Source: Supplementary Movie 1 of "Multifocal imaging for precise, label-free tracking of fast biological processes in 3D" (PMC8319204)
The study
The authors use an adapter that splits the microscope light into four paths, each with a different focus, and projects them side by side onto one camera chip, so four depths are recorded at once. They develop software to use such images on fast-moving, unlabelled specimens of different sizes.

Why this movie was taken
It is the largest-scale demonstration, a living adult Drosophila melanogaster (more than 2 days old, genotype not stated) that the authors describe as grooming. It was filmed in bright field through a stereomicroscope (1x, NA 0.11), without labels. Colours are a display scale for image intensity, not a marker. There are five unlabelled panels in a row: apparently the four simultaneous focal planes, then at far right the extended depth-of-field (EDOF) image computed from them. The depth order of the planes is not stated. The printed clock runs from 0.000 to 0.595 s over 120 frames, about 5 ms apart. Scale bar 1 mm.

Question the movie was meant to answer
What does each focal plane show of a moving fly, and how does the computed image compare with the single planes?

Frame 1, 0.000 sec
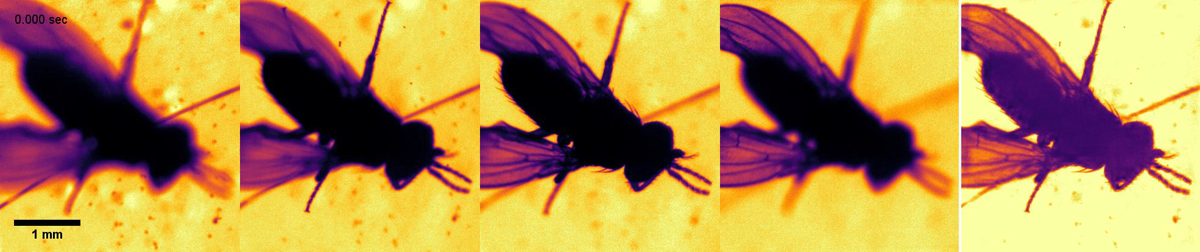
An adult fly grooms by coordinating its jointed legs. Bristle mechanoreceptors report touch or dust, circuits in the brain and ventral nerve cord select a movement, and motor neurons drive antagonistic muscles within the leg segments. In other studies, the forelegs sweep the eyes and antennae, then rub together to clean themselves, repeating several times per second, while the remaining legs support the body. This 0.6 s recording could therefore hold a few cycles, and the four depths test whether limbs moving in three dimensions can be followed together.

The fly is probably in a foreleg-cleaning posture: its two forelegs reach ahead of the head, nearly parallel and close together, while other legs splay outward like props. Focus supports this. The forelegs are sharp in the two middle planes but blurred in the first, where specks probably lying on the substrate and the outer part of a splayed leg are sharp, so the forelegs appear lifted. The wings diverge from the abdomen, and their veins are clearest in the third and fourth planes, apparently farther from the substrate. The thick, pigmented body blocks transmitted light, whereas the thin wing membranes pass it. One frame cannot yet show rubbing, and a paused reach remains possible.

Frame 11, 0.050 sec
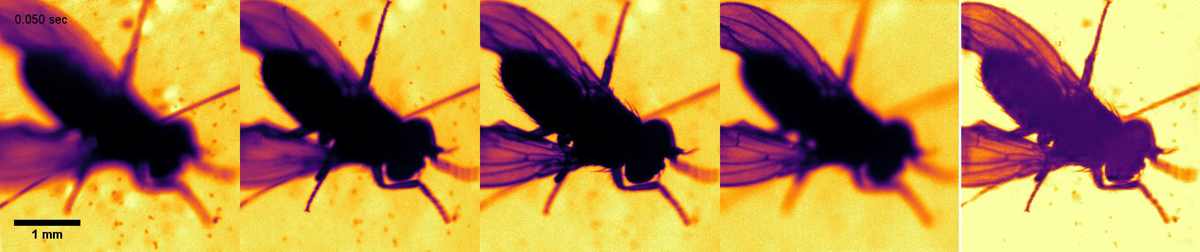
The fly is actively rubbing its forelegs, which rules out the paused reach I had left open. The two legs are crossed, most clearly from 0.015 to 0.035 s: their tibiae intersect in front of the face, so each tarsus emerges on the far side of the other. The tips spread to about 0.5 mm by 0.010 s. One tarsus then sweeps steadily across, while the other drifts the opposite way and turns to meet it after 0.030 s. They superimpose at 0.040 s, pass each other, and stand uncrossed about 0.8 mm apart by 0.050 s. Both legs stay sharp in the same middle planes as they cross, so they probably touch. In other studies, forelegs move in opposition during rubbing and scrape dust from each other (PMC8694699), which this stroke resembles.

The other legs, body and wings barely move, so the fly holds a stable stance while opposing muscles drive the forelegs, probably commanded by motor circuits in the front of the ventral nerve cord. As the legs separate, one tarsus smears across a broad arc, while the other leg bends beside the head, exposing what are probably its tibia and tarsus. The wide opening could begin another rub or a head sweep. One stroke gives no rhythm.

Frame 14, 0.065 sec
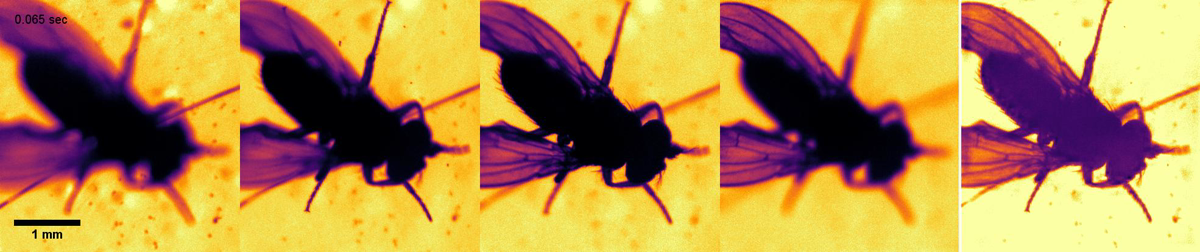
The fly keeps opening its forelegs and now draws both back toward the head, a bilateral retraction that makes a head sweep more likely than an immediate return to rubbing. On each side the bent femur-tibia joint moves out and back, opening a gap between leg and head. The tarsal tips part further, from roughly 0.8 to 1.2 mm. Both forelegs have probably received matched commands, with muscles in the thorax and coxa pulling the leg back while tibial flexors hold or deepen the bend.

The movement slows and the legs are not quite in step. The broadly smeared tarsus narrows by 0.060 s, then shifts toward the near antenna and overlaps it by 0.065 s. The opposite tarsus smears most at 0.055 s and is crisp by 0.065 s. Antagonist muscles are probably braking the swing. The overlap may be contact, but projection alone could produce it. The other legs and the body stay braced, so the forelegs move on a stable base.

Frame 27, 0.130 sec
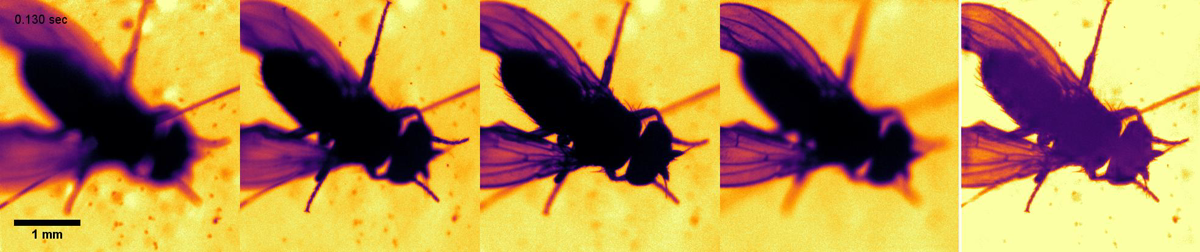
The fly finishes pulling its forelegs back and changes from a fast swing to a slow inward creep beside the head, while the head itself moves on the neck. Both tarsi withdraw quickly until about 0.085 s, then their tips drift only slightly, ending roughly 1.0 mm apart. The tarsus that overlapped an antenna is clear of it by 0.075 s, so any contact there was brief at most.

After 0.085 s both bent joints move back toward the head, the first leg's by almost 0.2 mm, and the gaps between legs and head shrink by about half on that side and a third on the other. Coxal and thoracic muscles are probably drawing the legs in gently. Meanwhile a slit of light opens at the neck on both sides, and both antennae, with their thin aristae, come into profile. Opening on both sides suggests the head pitches or extends rather than simply turning to one side. Neck muscles probably do this, though leg pressure could move the head passively. This favours preparation for a head sweep or its slow start, but no full stroke across the eye is visible yet. The thorax and propping legs stay still.

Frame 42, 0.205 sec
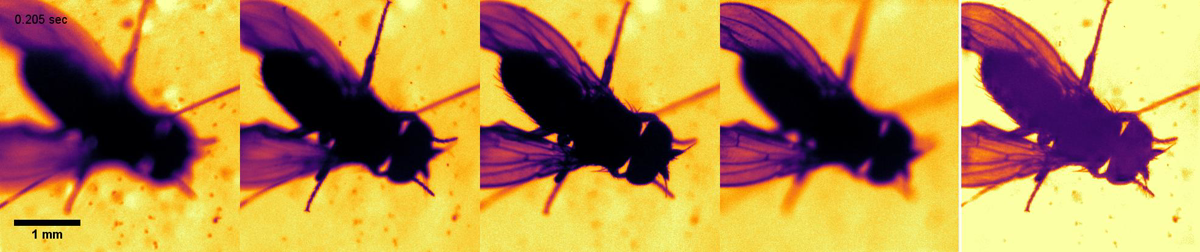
The fly now makes a slow, small foreleg movement against a head held nearly still, which fits the start of a head sweep better than a pause. The antennae barely shift and the neck slits stay open, so neck muscles are probably stabilising the head.

One foreleg hardly changes at first. The other, whose tarsus had overlapped the antenna, closes in on the head, mostly by 0.155 s, erasing the outer part of the gap between them. Its tarsus dips toward the near antenna, then reverses. Both tarsi then draw back, and by 0.205 s about a third of that tarsus's exposed length is hidden, against roughly a fifth of its partner's. Coxal and thoracic muscles probably pull the legs along the head under low, controlled force, with leg mechanoreceptors regulating pressure. Contact with the eye is plausible but hidden by the opaque head, and tilting in depth could also shorten the tarsi. The propping legs and thorax stay braced.

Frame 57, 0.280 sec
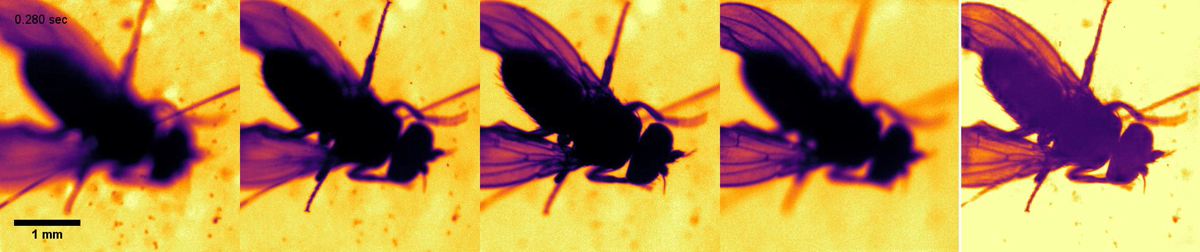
The fly releases its forelegs from beside the head one after the other. Until about 0.240 s both are almost still, apart from a slight outward drift of one tarsus, so the slow sweep I favoured looks more like a hold. That foreleg then swings clear, smearing at 0.255 s and standing well away from the head by 0.270 s. Within another 10 ms it folds sharply back along the head, while its partner, only starting to lift at 0.270 s, moves outward.

This stagger shows that the two forelegs need not move in matched phase. Local motor circuits can probably time each side separately, with extensor and flexor bursts alternating within each leg. The quick return could be a stroke or a repositioning; contact remains unproven.

The head turns again, widening the neck gap on the partner's side, but only once that leg moves away. It may be released from leg pressure or turned by neck muscles. The thorax and propping legs stay braced.

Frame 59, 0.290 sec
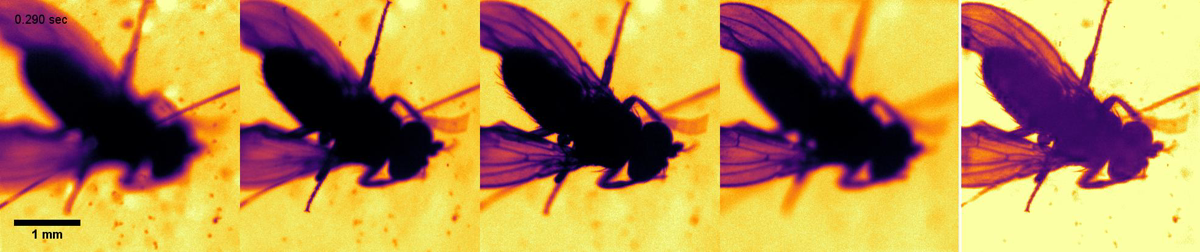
The fly reverses its partner foreleg about as fast as it swung it out. The tarsus is straight and crisp at 0.285 s, the turning point, and by 0.290 s its tip smears across roughly 0.3 mm back toward the head. The femur-tibia joint bends more sharply, so tibial flexors are probably taking over from extensors. This brief reach looks like repositioning before the next stroke.

The other foreleg also changes direction: its bent joint moves outward and forward, and its tarsal tip slides along the head's edge until it overlaps the near antenna. This would suit a wiping stroke, though contact remains unproven.

The head turns again, its silhouette broadening as that antenna moves partly out of profile and the neck gap beside the partner narrows. The gap starts closing while the partner stands clear, so that leg is not pushing it; neck muscles or the sweeping foreleg probably turn it. The thorax and propping legs stay braced.

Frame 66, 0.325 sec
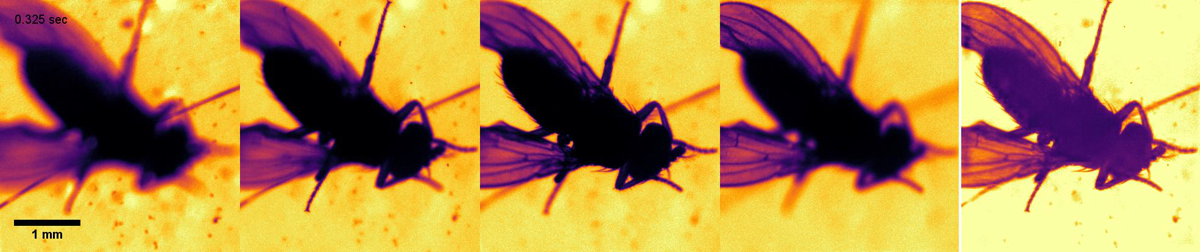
The fly brings both forelegs back into a shared movement and then slows, as the earlier stagger ends. The partner foreleg completes its return by 0.295 s, its tarsus already crisp beside the head, which supports repositioning. Both femur-tibia joints then shift forward by about a quarter millimetre, mostly by 0.310 s, probably driven by matched thoracic and coxal muscle activity.

The tarsi still act differently. One projects past the face near the antennae at 0.295 s, smears at 0.300 s and is swung outward by 0.310 s, a quick pass that fits the wiping stroke I suggested. The partner's tarsus instead drifts inward until it overlaps the base of an antenna at 0.325 s.

Both legs now bend where tibia and tarsus meet the head's edge, as expected if they press on it and their sensory bristles and strain sensors are loaded. This strengthens the case for contact, but muscles could bend the joints without touch. The antennae shift little, so the neck probably steadies the head; thorax and propping legs stay braced.

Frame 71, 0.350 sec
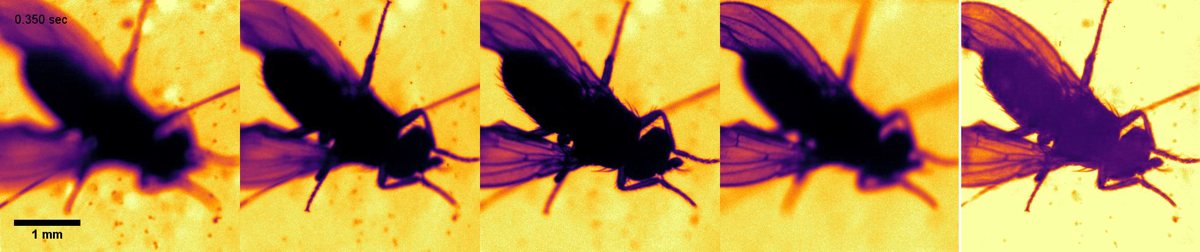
The fly carries its forelegs through a slow forward stroke that speeds up after 0.340 s and ends with both tarsi moving off the face, the strongest sign of a head sweep so far. The partner's tarsus, which overlapped an antennal base, swings slightly across the front of the face and separates from that antenna by 0.350 s. The opposite tarsus emerges further from behind the head, its tip advancing about 0.25 mm, mostly after 0.340 s. It also sharpens in the second plane, so it tilts or drops in depth, probably toward the substrate. Thoracic and coxal muscles probably push the legs forward while tibial extensors begin to open the joints.

The head turns toward that emerging leg: the antenna shifts about 0.15 mm and the gap beside the partner's femur lengthens. Neck muscles may aim the head into the stroke, or the partner may drag it, since head and leg move together. Contact remains likely but unproven. The thorax and propping legs stay braced.

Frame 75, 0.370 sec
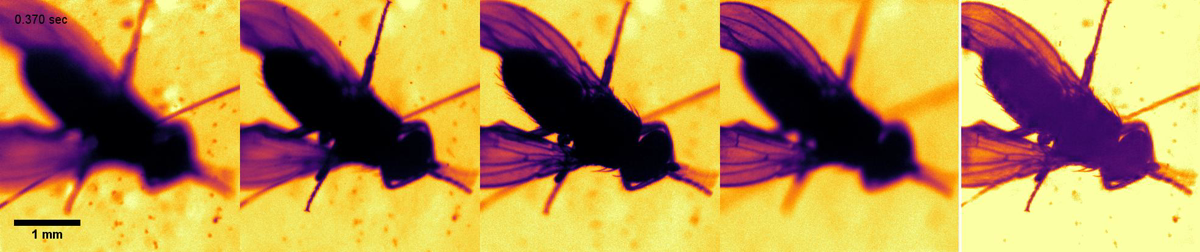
The fly now brings its forelegs together in front of the face, apparently switching from the head sweep to the rub seen at the start. In other studies, flies alternate head sweeps with leg rubbing, which moves collected debris from bristle to bristle.

The legs close one at a time. The tarsus opposite the partner jumps about 0.2 mm inward between 0.355 and 0.360 s, appearing in both its old and new positions in one exposure, and is crisp and nearly still by 0.365 s. The partner's tarsus then smears across the remaining gap at 0.370 s. Adductor muscles at the leg bases probably fire in staggered bursts, so one leg may be braced as a target for the other. Both work near the middle planes, so they could meet, but contact is not yet visible.

The partner's bent joint moves inward as its gap with the head narrows, while the antenna shifts only slightly, so leg adduction explains this better than a large head turn. The thorax and propping legs stay braced.

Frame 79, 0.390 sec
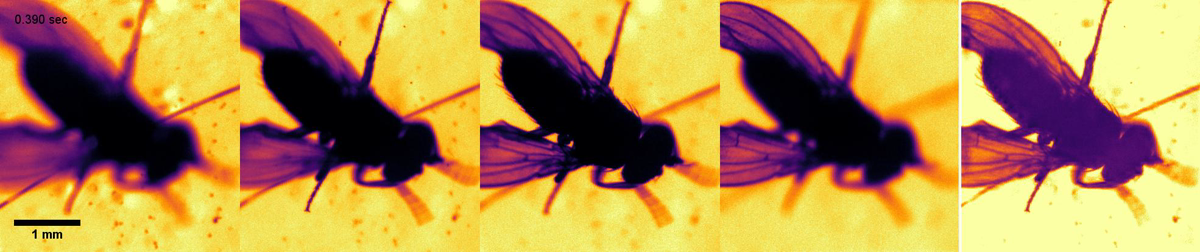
The fly brings its forelegs together and throws them apart almost at once, so this looks like one brief clap, not the switch to sustained rubbing I suggested. The tarsi overlap at 0.375 s, while both are still smeared, and lie side by side at 0.380 s. The legs lie in the same middle planes, so they probably touch, but no crossing of the tibiae is visible, unlike the opening rub. The partner's tarsus is crisp at its turning point, its tip curled outward, perhaps because the flexible tarsal chain lags or is pushed by its neighbour. The tips then separate to about 0.5 mm by 0.385 s and 1.0 mm by 0.390 s.

The leg opposite the partner leads: its bent joint slides back about half a millimetre, opening a gap beside the head. The partner's joint re-emerges only by 0.390 s, so opposing muscles again probably fire in staggered bursts.

About 0.34 s separates this meeting from the superposition at 0.040 s, with a hold and a sweep between, so one interval cannot give a grooming rhythm. The thorax and propping legs stay braced.

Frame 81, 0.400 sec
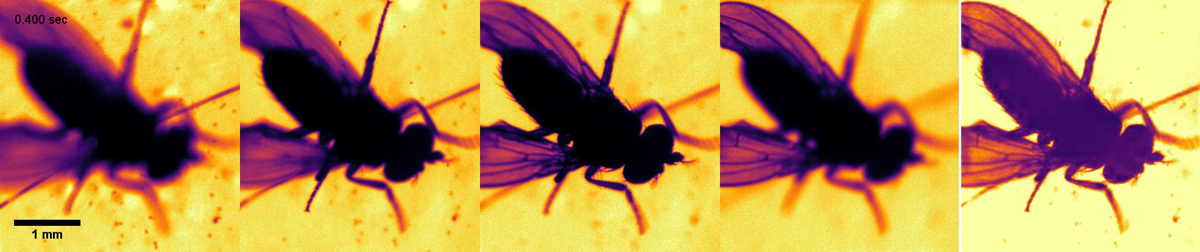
The fly spreads its forelegs into a second wide opening, again 20-25 ms after the tarsi came together, so meeting followed by opening could be a repeatable unit of its grooming. The tips part from about 1.0 mm to at least 1.6 mm.

The two legs finish at different times. The leg opposite the partner is already braking: its tarsal smear narrows steadily while its bent joint shifts only about 0.1 mm, and by 0.400 s its tibia stands clear of the head. The partner catches up, its femur-tibia joint moving back and out about 0.4 mm at a nearly steady pace. Thoracic and coxal muscles probably drive the partner while antagonists, helped by passive joint stiffness, brake the other leg.

The head barely turns: the eye outlines hold still and the antenna shifts about 0.05 mm. The neck gap therefore opens mainly because the partner uncovers it. With both tarsi clear of the face, this is probably recovery before another sweep, not a wiping stroke. The thorax and propping legs stay braced.

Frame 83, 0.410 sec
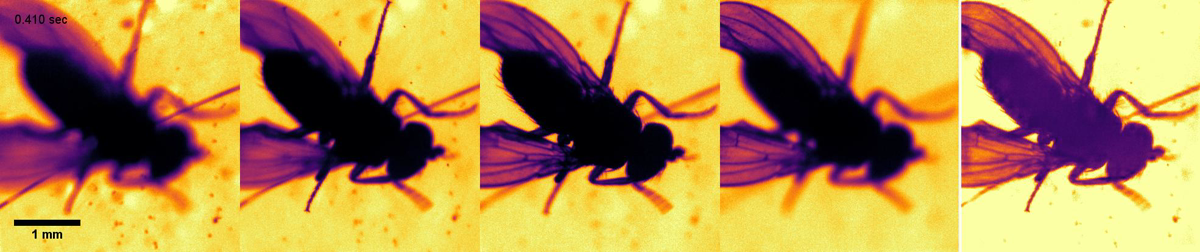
The fly's two forelegs fall out of step again: the leg opposite the partner begins its return while the partner is still finishing its outward swing. The reversing leg's femur-tibia joint stays almost fixed as its tibia closes on the head, overlapping the head's edge by 0.410 s, and its smeared tarsus swings toward the face, its tip covering roughly half a millimetre. Movement about a nearly fixed knee points to tibial flexion, probably helped by rotation at the leg base.

The partner's knee moves outward about 0.2 mm, then 0.1 mm. Its tarsus smears broadly at 0.405 s but is crisp by 0.410 s, so antagonists have probably braked it near its turning point. The outward-curled tip may be flexible tarsus overshooting.

This supports recovery before another sweep. The head turns slightly, the antenna shifting about 0.1 mm toward the partner's side, mostly as the opposite tibia reaches it; a push or neck muscles could explain this. The thorax and propping legs stay braced.

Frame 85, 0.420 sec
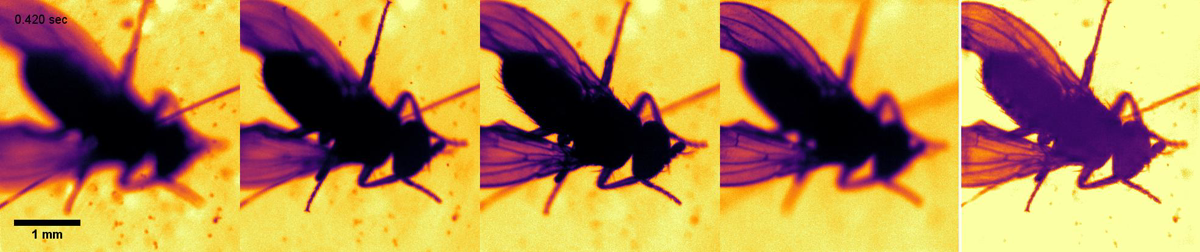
The fly brings its second foreleg in, so both legs are back at the head about 20 ms after the wide opening began to brake. This supports reading that opening as recovery before another sweep. The partner reverses roughly 5-10 ms behind its neighbour: its tarsus smears across about 0.4 mm at 0.415 s, then lies fairly crisp in front of the face at 0.420 s, alongside the near antenna. Its knee shifts only about 0.1 mm while the tibia folds against the head's edge, so tibial flexors probably dominate, as they did on the other side. Contact with the antenna is plausible but unproven.

The opposite tarsus slows and sharpens, yet its knee keeps moving outward and forward, as if the leg base were advancing while the tarsus is braked.

The head turns slightly toward the incoming partner, narrowing in outline and opening the neck gap on the other side. That direction opposes any push by the partner, so neck muscles or the opposite leg probably turn it. The thorax and propping legs stay braced.

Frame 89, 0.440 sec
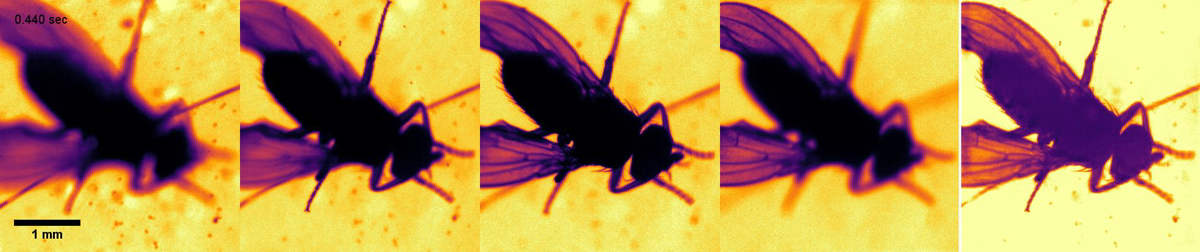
The fly pushes both forelegs forward together in what looks like another head sweep, slow until about 0.435 s and then faster. Each knee advances 0.2-0.25 mm along the head. The tarsal tips drift until both smear at 0.440 s as they converge from about 0.95 to 0.75 mm apart. Thoracic and coxal muscles probably drive the matched advance, with sustained touch keeping the legs slow until they slip free, though contact is still unproven. In other studies, the forelegs likewise move together during head sweeps (PMC8694699).

The head turns back toward the leg opposite the partner: the near antenna shifts about 0.15 mm, separating from the partner's tarsus, and the neck gap lengthens on the partner's side. The same turn accompanied the 0.325-0.350 s stroke, so it is probably part of the sweep, whether driven by neck muscles or by drag from the partner.

This stroke follows the last leg meeting within 65 ms, without the long hold seen earlier, so the time between rub and sweep varies. The thorax and propping legs stay braced.

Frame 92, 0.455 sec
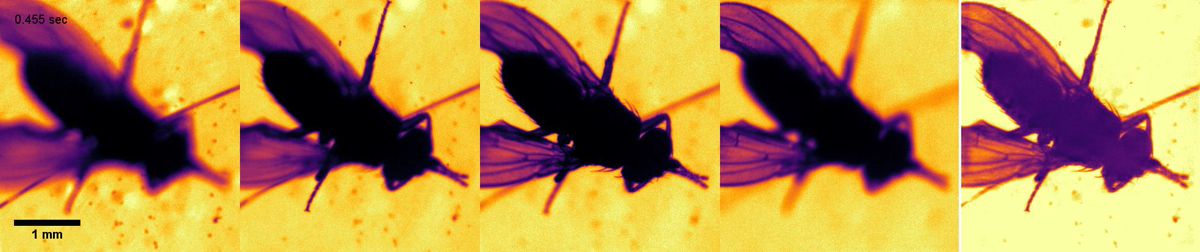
The fly finishes the sweep by bringing both forelegs together in front of the face, a third meeting and probably the start of another rub or clap. The tips close from about 0.75 to 0.15 mm at a nearly steady rate. Both tarsi smear at 0.450 s, then overlap along much of their length and are crisp at 0.455 s. They are sharp in the same middle planes, so they probably touch.

Both knees advance 0.2-0.25 mm, and the legs converge together rather than one after the other as before 0.375 s. Matched adductor bursts at the leg bases probably drive this, while contact or antagonists stop the tarsi.

The antenna shifts about 0.1 mm toward the partner's side and that neck gap nearly closes, so the head has turned back, actively or dragged by the legs, while the partner's advancing femur helps hide the gap. Only about 80 ms separates this meeting from the last, against 340 ms before, so sweep length varies. The thorax and propping legs stay braced.

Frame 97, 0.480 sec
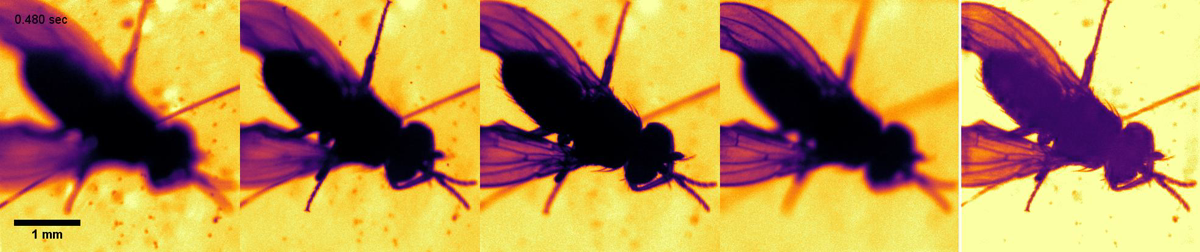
The fly keeps its forelegs together instead of throwing them apart, so the meeting and fast opening I suggested as a repeatable unit are not obligatory. The distal tarsi fan from about 0.15 to 0.35 mm apart by 0.470 s, then nearly stop at 0.4 mm, while their proximal parts still overlap in front of the face. Unlike the opening rub, the tibiae do not intersect: they end at a common point, from which the tarsi bend apart. This fits legs pressed together at the tarsal bases in a slower rub, adductors probably maintaining pressure, though overlap in projection cannot prove it or fully rule out crossed tarsi.

The partner's knee moves inward about 0.15 mm and disappears behind the head, while the other knee stays almost fixed after 0.460 s, perhaps as a brace. The head turns further toward the partner: the antenna shifts about 0.15 mm, its arista clears the legs, and light appears between the face and the opposite tibia. Because the legs' overlap shifts the other way, neck muscles explain this turn better than drag. The thorax and propping legs stay braced.

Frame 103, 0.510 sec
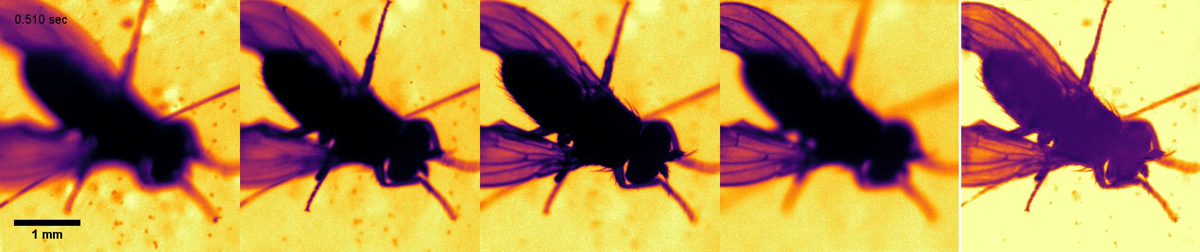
The fly ends this longer meeting by flinging its forelegs apart, so the fast opening was delayed rather than omitted. Until 0.495 s the overlap persists while the tips creep forward about 0.1 mm, and light opens between the face and the partner's tibia. This fits a slow, pressed rub held by adductors, with the legs supported mainly against each other.

Both tarsi then smear at 0.500 s and have separated along their length by 0.505 s. The opposite knee moves outward about 0.2 mm, opening a gap beside the head, and its tarsus is nearly sharp by 0.510 s. The partner's knee re-emerges while its tarsus still swings past the antenna, so braking is again staggered. The tips never visibly swap sides as the legs part, which supports tarsi lying side by side and bent outward, not a crossed stroke like the opening one.

Variable meeting length followed by rapid release suggests that circuits, perhaps using bristle feedback, adjust rub duration. The antenna shifts little; the thorax and propping legs stay braced.

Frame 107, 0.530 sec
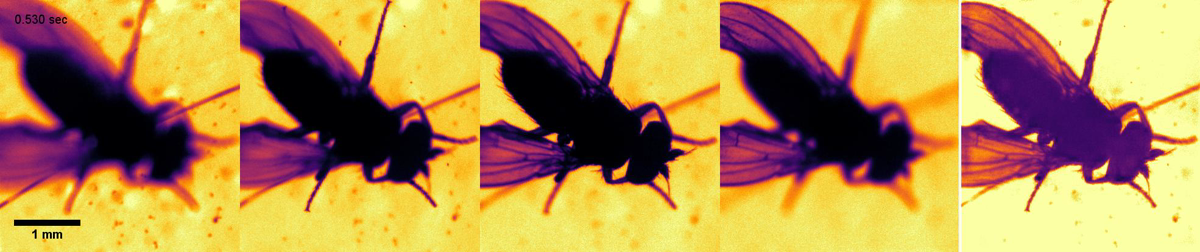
The fly follows the release by drawing both forelegs back beside the head, probably recovery before another sweep. The partner leads: its knee moves out and back about 0.3 mm at a nearly steady pace, and its tarsus clears the near antenna by 0.525 s. The opposite tarsus first dips inward by roughly 0.1 mm, overlapping the other antenna at 0.515 s, then withdraws as its knee shifts back about 0.2 mm. That dip may be an elastic rebound after braking, or a slight tibial flexion.

Thoracic and coxal muscles probably pull both legs back while tibial flexors keep the joints bent. The tips reach only about 1.1 mm apart and slow, resembling the 0.055-0.085 s withdrawal more than the wider 0.400 s opening, so recovery amplitude also varies.

Both antennae barely shift, so the gaps beside the head open because the legs move, not because the neck turns. The thorax and propping legs stay braced.

